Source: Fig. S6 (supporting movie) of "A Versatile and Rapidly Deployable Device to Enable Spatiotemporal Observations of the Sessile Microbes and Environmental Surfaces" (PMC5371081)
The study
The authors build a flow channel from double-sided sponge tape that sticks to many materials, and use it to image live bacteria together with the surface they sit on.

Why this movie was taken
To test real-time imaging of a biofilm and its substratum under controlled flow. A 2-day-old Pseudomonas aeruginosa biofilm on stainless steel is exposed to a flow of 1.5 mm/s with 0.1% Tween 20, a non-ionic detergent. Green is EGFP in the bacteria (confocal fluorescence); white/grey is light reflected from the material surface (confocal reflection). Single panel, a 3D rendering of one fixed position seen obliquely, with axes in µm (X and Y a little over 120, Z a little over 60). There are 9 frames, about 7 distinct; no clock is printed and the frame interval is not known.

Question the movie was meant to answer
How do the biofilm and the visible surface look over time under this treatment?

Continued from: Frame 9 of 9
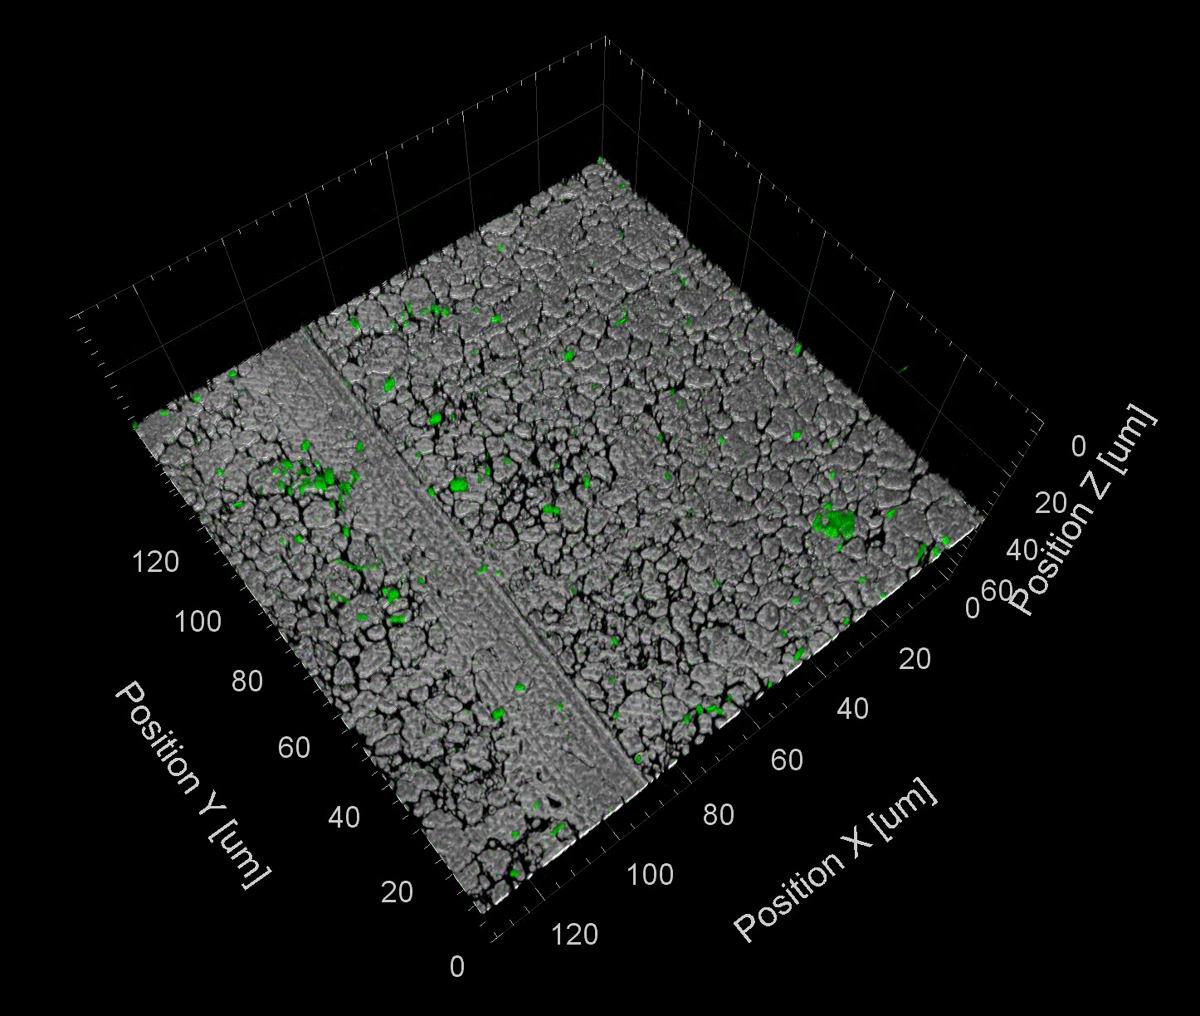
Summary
Pseudomonas aeruginosa in a biofilm stay put through adhesion to the surface and to one another, which in this species generally depends on adhesins and a secreted matrix (PMC6522473), unlabelled here. Tween 20 probably weakens those contacts while shear carries loosened cells away. With no clock, times are frame numbers, and cover is what is visible in the oblique view. In frame 1 an uneven, nearly confluent lawn of EGFP-positive cells covers the steel. Steel first shows in frame 2 and lines up in a straight strip in frame 3. By frame 4 the layer has thinned, its mound is less than half as thick, and cover is about 97%. Gaps widen and join in frame 5 (90%), and in frame 6 the lawn is a perforated network (65%). The largest loss follows: by frame 7 (28%) mostly rods and small groups remain, with the thick centre clearing late. Frame 8 (9%) leaves sparse cells, a few filaments and two clump remnants. Frame 9 (3%) leaves a small, firmly held remainder. Early gaps are small and no lifting sheet was caught, so erosion in small units fits best, but events between frames were not seen.

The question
The movie clearly answers how biofilm and visible surface look: the biofilm goes from near-complete cover (frame 1) through first specks, thinning and gaps (frames 2 to 5) and loss of continuity (frames 6 and 7) to scattered survivors (frames 8 and 9). As cells leave, the steel's grains, dark crevices and smoother band become visible, clearest in frames 8 and 9. The metal shows no evident change of its own; its changing appearance mainly reflects uncovering. The cause is answered only partly: without a detergent-free flow control, Tween 20 cannot be separated from shear, and lysis could also remove EGFP. Rates and cell viability cannot be judged.

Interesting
1. Nearly all the rods, pairs and clump remnants left in frame 9 sit where cells already were in frame 8. They may have stronger adhesins or matrix binding. Persistence is clear, the cause is a guess. Stain Psl, Pel and extracellular DNA, compare adhesin mutants, and test viability and regrowth.

2. Filaments up to roughly 20 µm long, against 2 to 3 µm for neighbouring rods, stand out in frames 7 and 8, then most are gone or faint in frame 9. They may be undivided, perhaps stressed cells, or chains, and length may increase drag. Their presence is fairly certain, the explanation is not. Membrane and DNA stains would show septa and nucleoids; tracking by length would test drag.

3. The first steel to appear (frames 2 to 4) lies along the strip later recognised as a smoother, straight band, and that band stays barer than neighbouring grainy steel through frame 6, with the difference fading by frames 7 and 8. Crevices show no clear excess of surviving cells. Texture may set where clearing starts, but thinner initial cover there is equally possible. The coincidence is clear, the cause uncertain. Grow biofilms on polished, etched and scratched steel, and compare loss at matched starting thickness.

